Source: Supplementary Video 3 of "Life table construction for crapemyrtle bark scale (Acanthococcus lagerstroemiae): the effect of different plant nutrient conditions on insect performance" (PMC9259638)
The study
The authors rear individual crapemyrtle bark scale insects, a sap-feeding pest, on rooted Lagerstroemia fauriei 'Fantasy' cuttings in small petri-dish chambers (25 °C, 12:12 light:dark). The agar holds water only, 0.01 MS or 0.1 MS nutrient salts. They check the insects daily to record stages, survival and egg laying.

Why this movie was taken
It is part of the basic description of the male life history, between the second-instar nymph and the adult. It follows one second-instar (N2) male. It is a single-panel, natural-colour view with no fluorescent marker or label; the small greyish insect is at the lower edge of a brown, horizontal, stem-like piece. The nutrient treatment, the exact camera set-up, the frame interval and the total duration are not stated, and no clock or scale bar is seen in the first and last frames. The paper gives nymphs as about 0.3–3 mm long, depending on age and sex. The file has 2241 frames.

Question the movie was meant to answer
What does a second-instar male do at this point in its development, and do its position, body surface and outline change over time?

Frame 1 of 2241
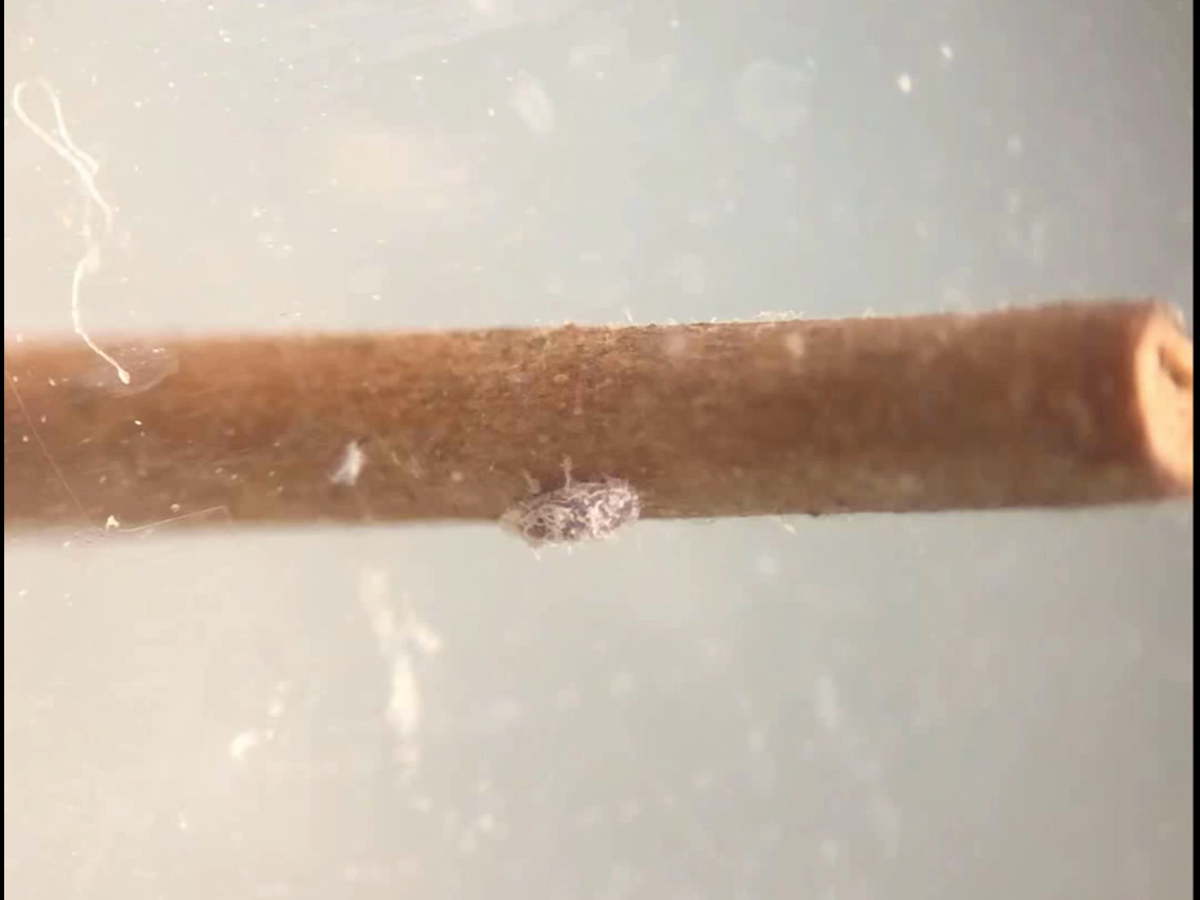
This is a second-instar male crapemyrtle bark scale on a woody stem, probably near the end of its feeding life. In felt scales generally, nymphs push thread-like stylets through the bark to draw sap, while glands opening through the cuticle secrete wax. Males then diverge from females: the late second instar stops feeding and spins wax filaments into a felted sac, where it passes through non-feeding prepupal and pupal stages before emerging as an adult. The sac probably limits water loss and shields the nearly immobile insect while its tissues are rebuilt. The movie asks how the nymph reaches that transition: whether it walks, settles or builds its cover.

At this moment the male lies lengthwise against the side of the stem, an elongate oval that is still exposed. Pale, patchy strands, most likely wax, lie over its dark grey body, and fine projections, either filaments or setae, stand out from its margin. The cuticle still shows between the strands, so no closed sac has formed; secretion has either just begun or left only a loose coat. The mouthparts and legs cannot be resolved, and one frame cannot show whether it is feeding, resting or moving.

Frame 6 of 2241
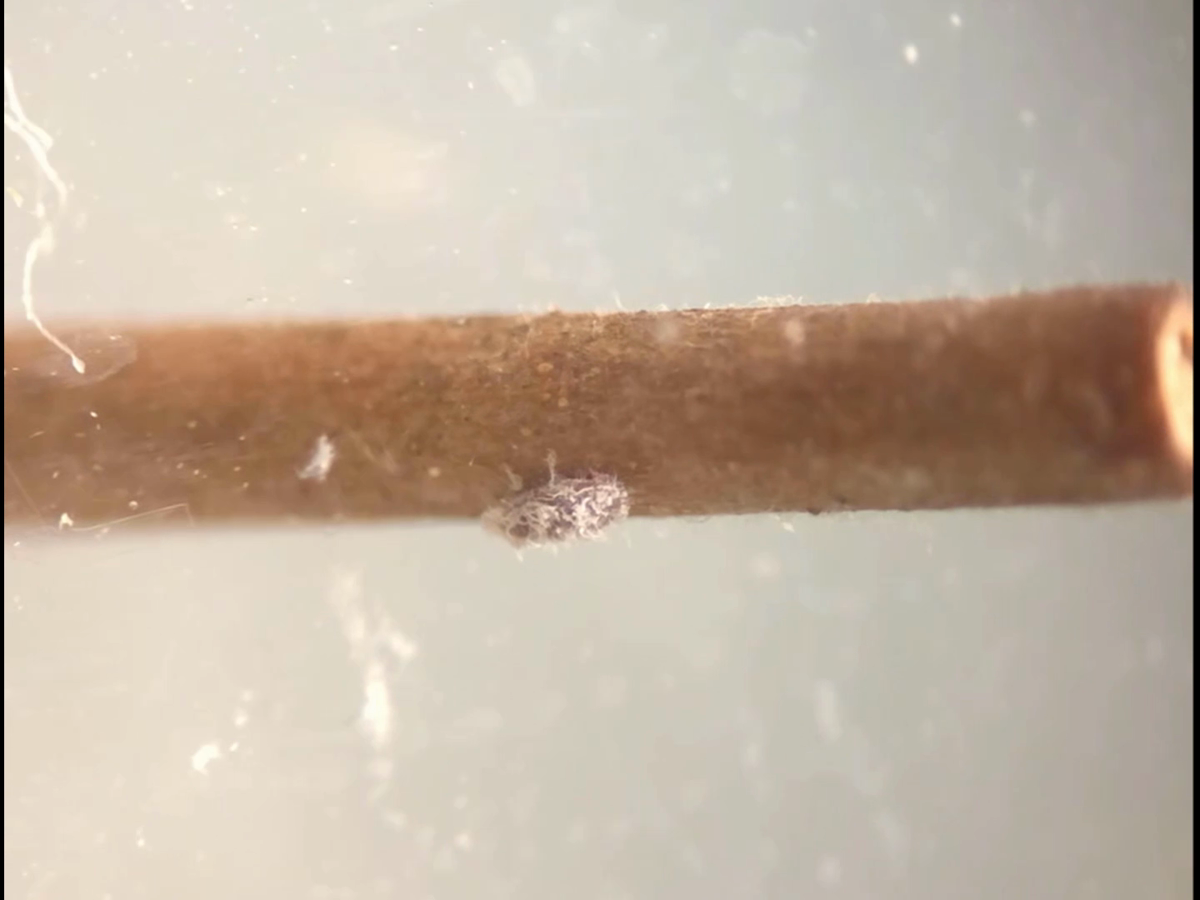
The male stays settled: he keeps his place against the bark relative to the small bump on the stem edge, and shows no visible walking, turning or change of posture. His apparent enlargement matches that of the stem, so it is a closer view rather than growth or swelling.

The sharper view supports the earlier reading of the pale strands as wax. They look like fine, curled threads crossing the back, with dark cuticle still showing between them and a larger dark window near the end farther from the shoot's cut end. In scale insects generally, pores and tubular ducts in the cuticle extrude wax as threads, which tangle into felt as they accumulate. This coat was probably laid down before the movie began, since no strand visibly lengthens here. Stillness alone cannot separate feeding through inserted stylets from resting before the sac is spun.

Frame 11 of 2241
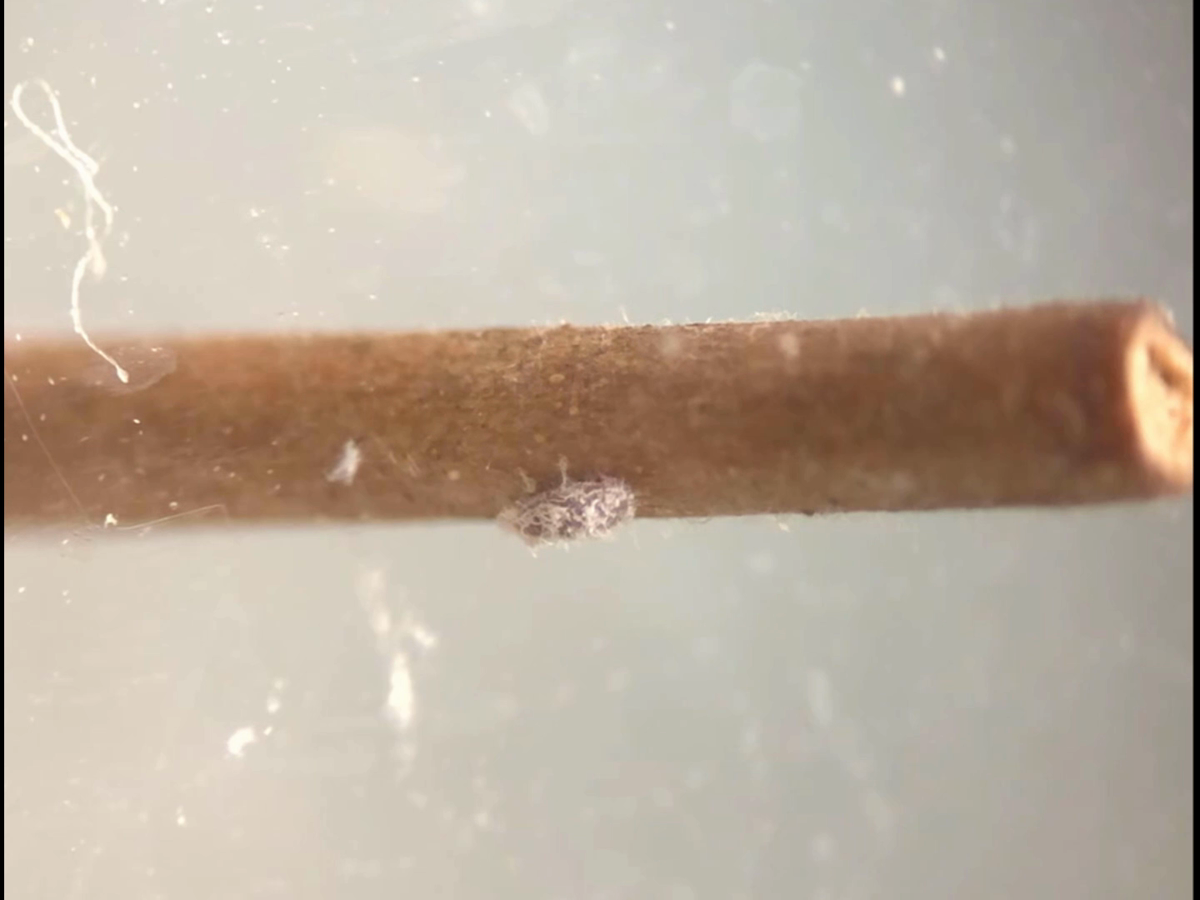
The male remains settled, and neither his position nor his coat visibly changes. He keeps the same distance from the small bump on the stem edge once the slightly wider view is allowed for, and his apparent shrinkage matches the stem's. Dark cuticle still shows between the wax threads, so any secretion under way is too slow to detect over this interval.

More of the stem's cut end is now in view, showing pale wood inside the bark, so he sits some way along the side of a cut shoot. In plants generally, severed phloem seals itself, but whether living tissue still supplies sap beneath him cannot be judged here. No honeydew droplet, which would point to active feeding, can be made out, though one could be missed at this scale. Feeding and pre-sac resting both remain possible.

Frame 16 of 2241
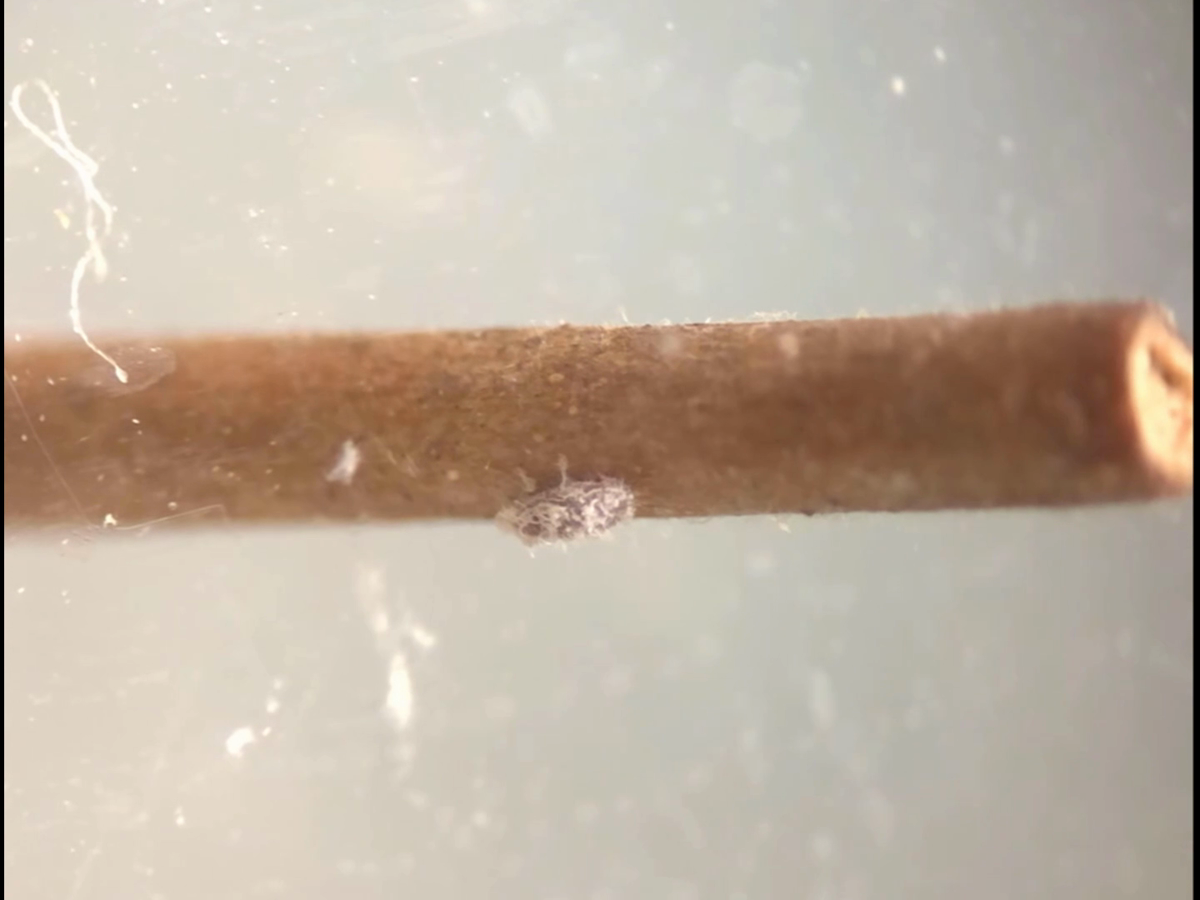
The male does not visibly move or add to his cover. The view is now nearly constant, so this is a cleaner test of stillness than before: his body keeps its place and angle against the bark relative to the bump on the stem edge. His coat looks slightly paler, but the tone of the stem and chamber shifts too, so this is not evidence of fresh wax. Dark cuticle still shows between the threads.

Holding one spot this steadily suggests he is settled rather than pausing in mid-walk, though the unstated frame interval means the pause could be brief. In scale insects generally, both a feeding nymph anchored by its stylets and a male about to spin his sac can stay this still, so the frames do not yet tell these apart.

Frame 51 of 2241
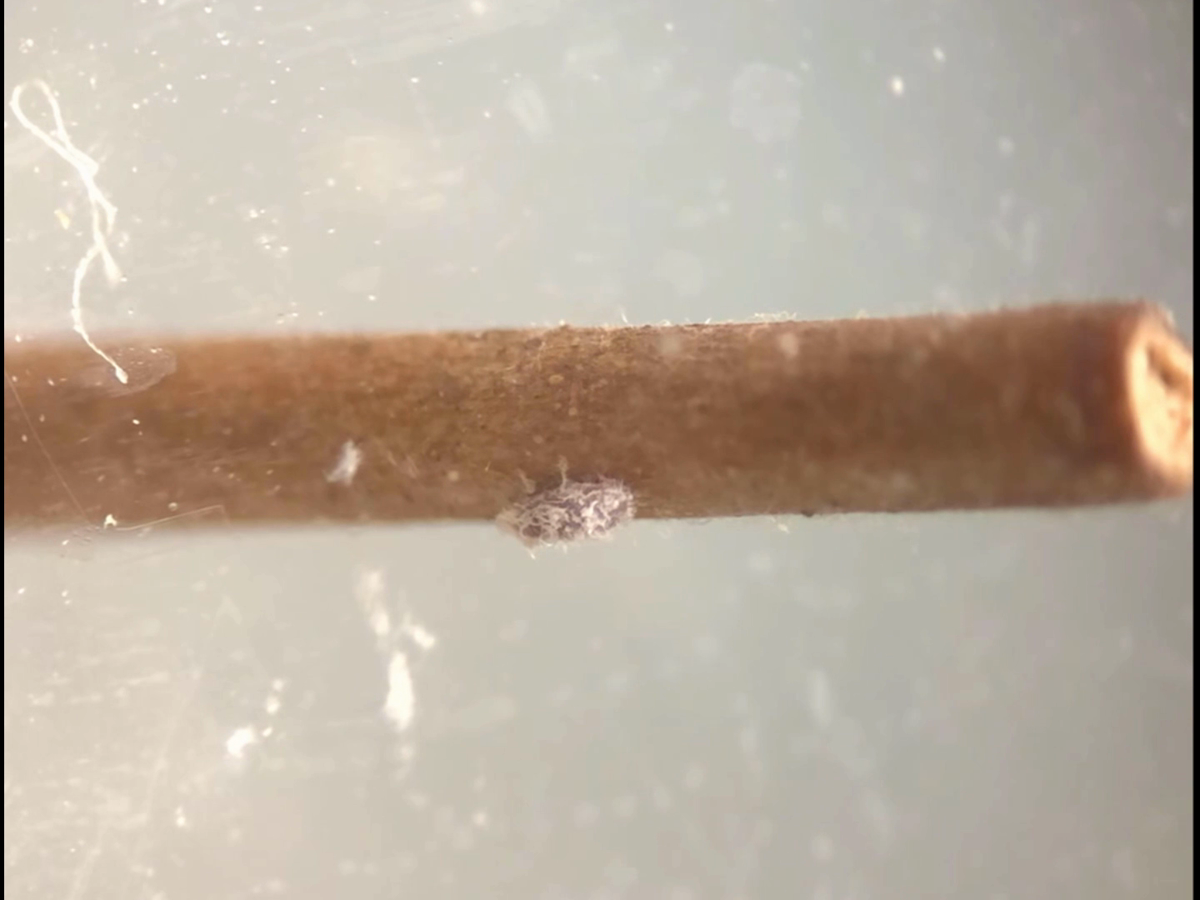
The male stays settled through a longer interval, with no visible step, turn or change in body outline. He keeps the same spacing from the bump on the stem edge, and dark cuticle still shows between the same tangled wax threads. His coat now looks slightly darker again, as does the chamber behind him, which supports the earlier view that its paler tone was an effect of exposure, not fresh wax.

The unchanged threads suggest that he is not building his sac fast enough to show here; his glands could still be secreting slowly, or be inactive. In scale insects generally, sap is drawn by small pumping muscles inside the head, so a feeding nymph need not move on the outside. Stillness therefore remains compatible with both feeding and pre-sac rest, and only walking off, which would require withdrawn stylets, or obvious new wax would help decide.

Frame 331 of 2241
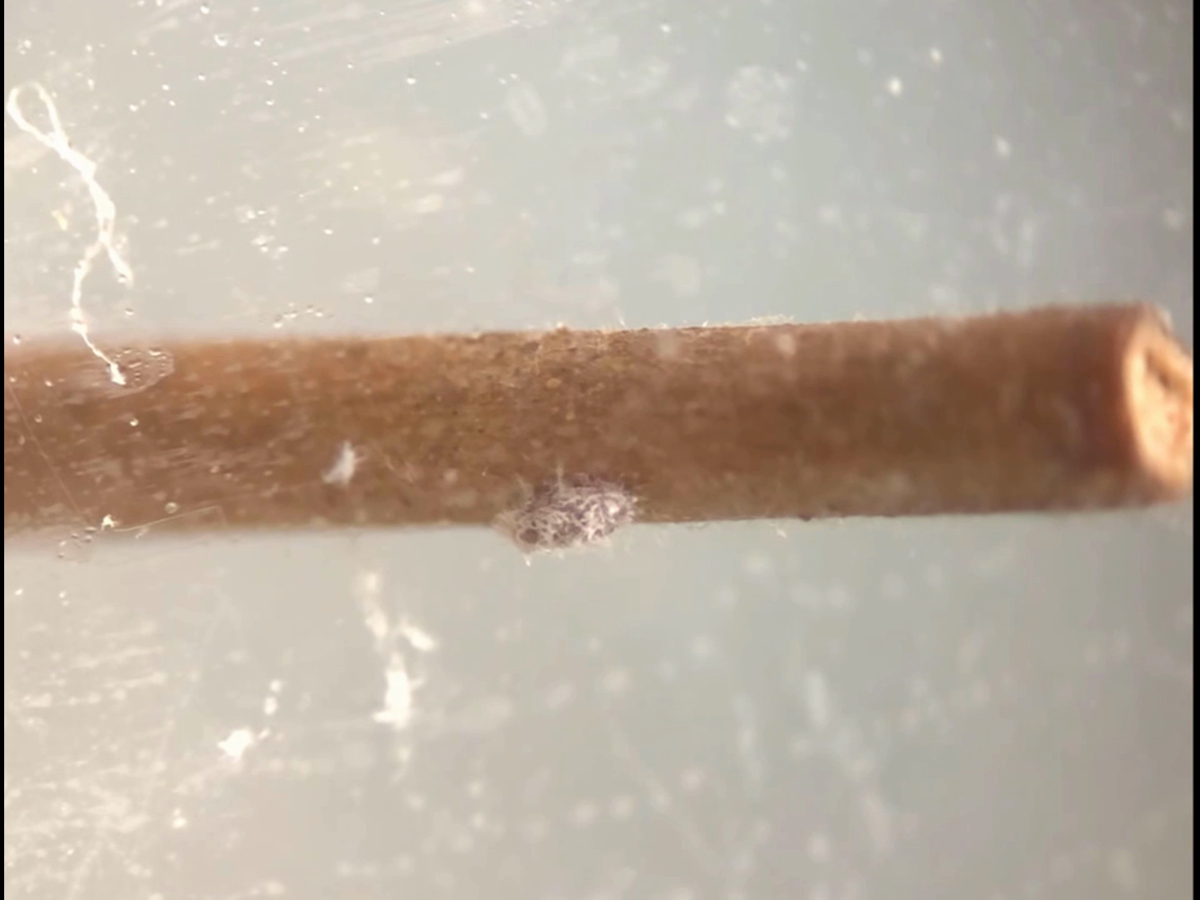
The male stays at the same site but begins to move in place, and his felt starts to spread onto the bark. He is nearly still until about frame 250, then the threads and dark gaps on his back shift back and forth from frame to frame by up to about 3% of his body length, most at the end farther from the shoot's cut end, while the bark beside him holds still. He does not walk or turn. This is a bout of small rocking or contracting movements, which rules out a wholly inert nymph.

Along his stem-facing flank a darker, loose mesh of fine threads now rises over the bark, and a few threads stand out beyond the end nearer the cut. Probably his wax ducts are extruding new filaments, an early step toward a felted sac, while the loops on his back stay open. The movements might help press or place thread, but they could equally be part of withdrawing the stylets or preparing to molt; the frames do not show which. Rocking at a fixed site leans away from undisturbed feeding without excluding it.

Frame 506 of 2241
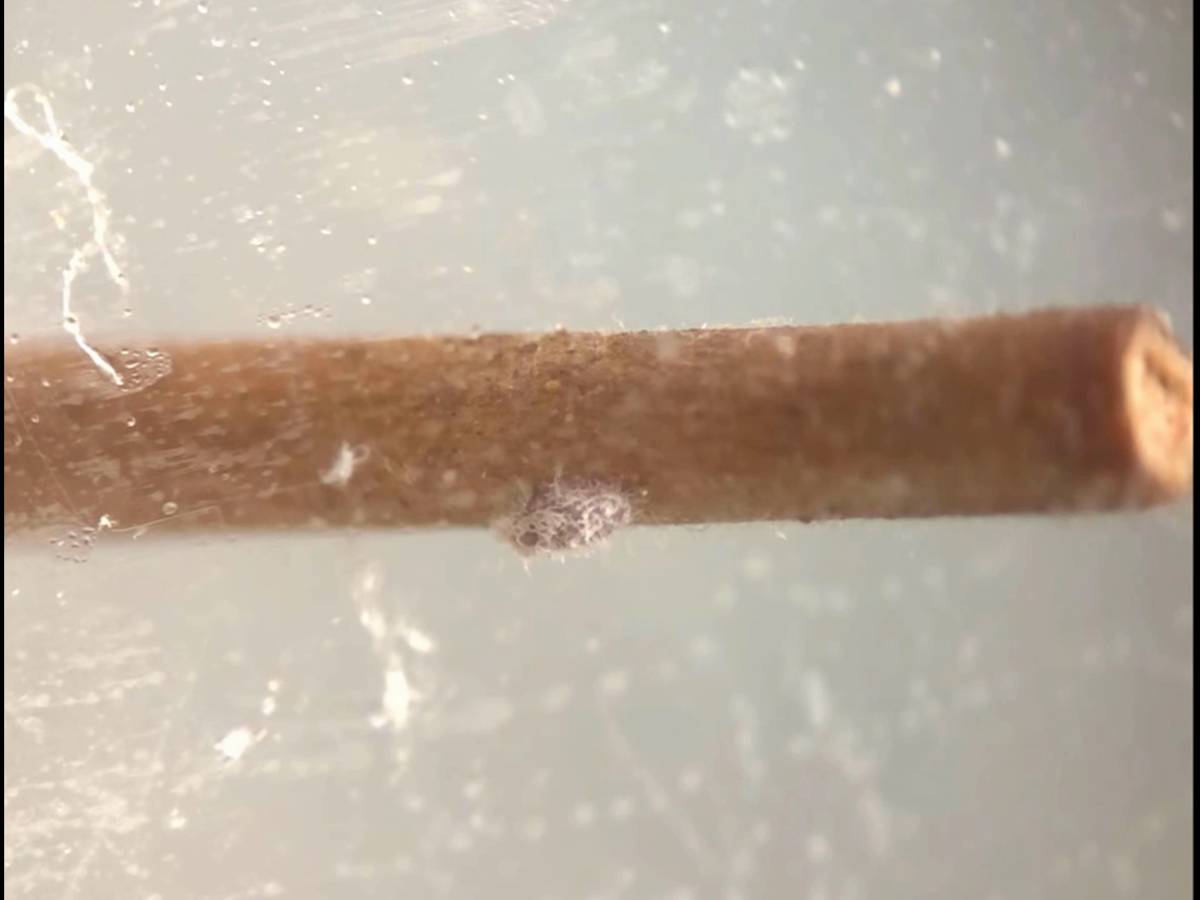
The male keeps rocking in place until about frame 410 and then falls quiet, while his felt spreads over the bark on his stem-facing side. During the bout the gaps and threads on his back, and the tip at the end farther from the cut, jump slightly between frames against a steady stem edge; afterwards he is nearly still. His site and angle on the bark do not otherwise change.

The loose mesh on the stem-facing flank becomes paler, more even and higher against the bark. On his back the loops stay open: the dark gaps cover about as much area as before, and the large window near the end farther from the cut is still there. The first clear gain is therefore along the margin next to the bark, probably from ducts there extruding thread that fills the angle between body and stem, perhaps fixing the cover down. Movement and secretion overlap in time, but nothing shows that one drives the other. The cover is still open, and whether he has stopped feeding cannot be seen.

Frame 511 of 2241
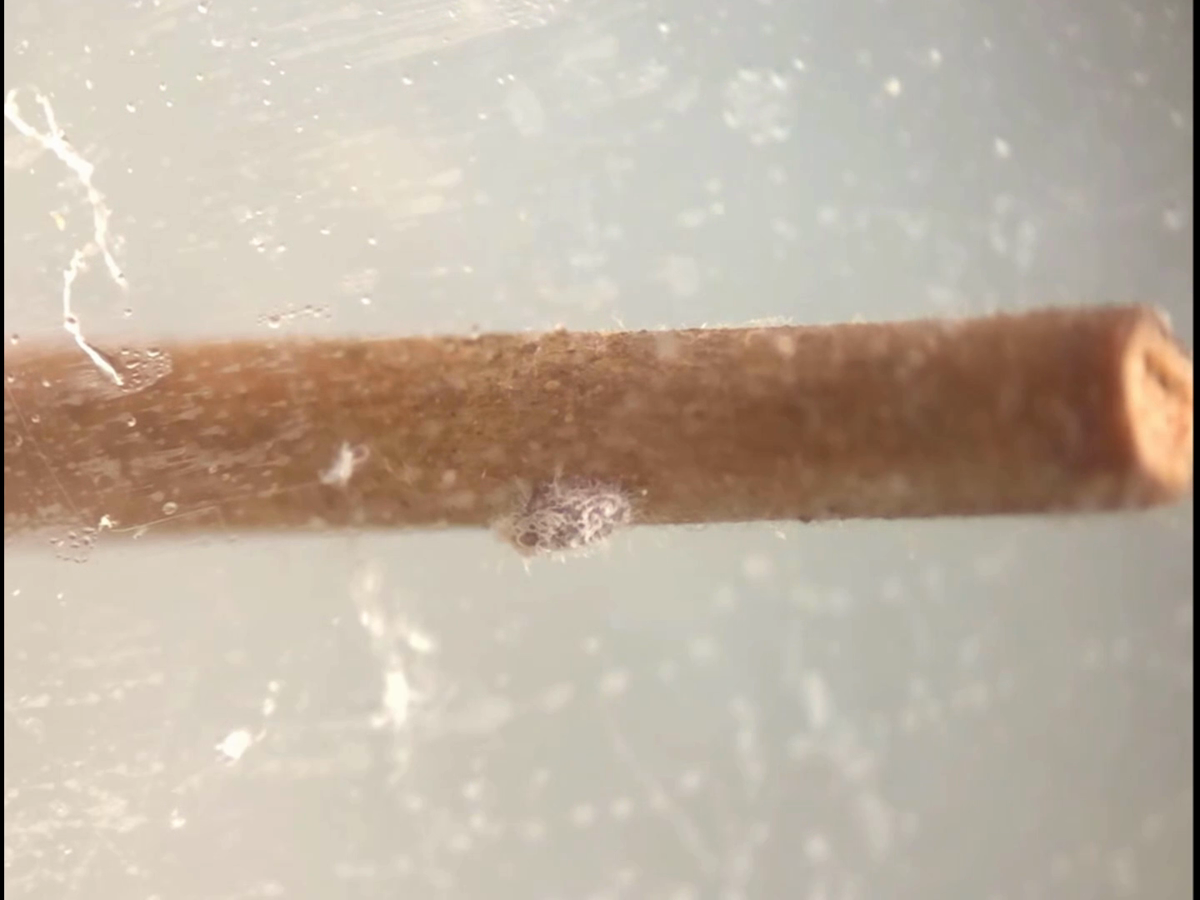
The male does not visibly move or change his cover over this short interval. His body keeps its place and angle against the bark, and the same wax mesh, gaps of dark cuticle and fringe of short threads remain. The coat looks slightly different in tone, but the stem and chamber surface change brightness too, so this is not fresh wax.

His stillness here belongs to the quiet spell that followed the last bout of rocking. It neither confirms nor contradicts the slow spread of felt noted earlier: that change appeared only across hundreds of frames, so a few frames would be too short to show it. If his ducts are secreting, they are probably adding a little thread at many points. He remains settled under an open cover, and whether his stylets are still in the bark cannot be seen.

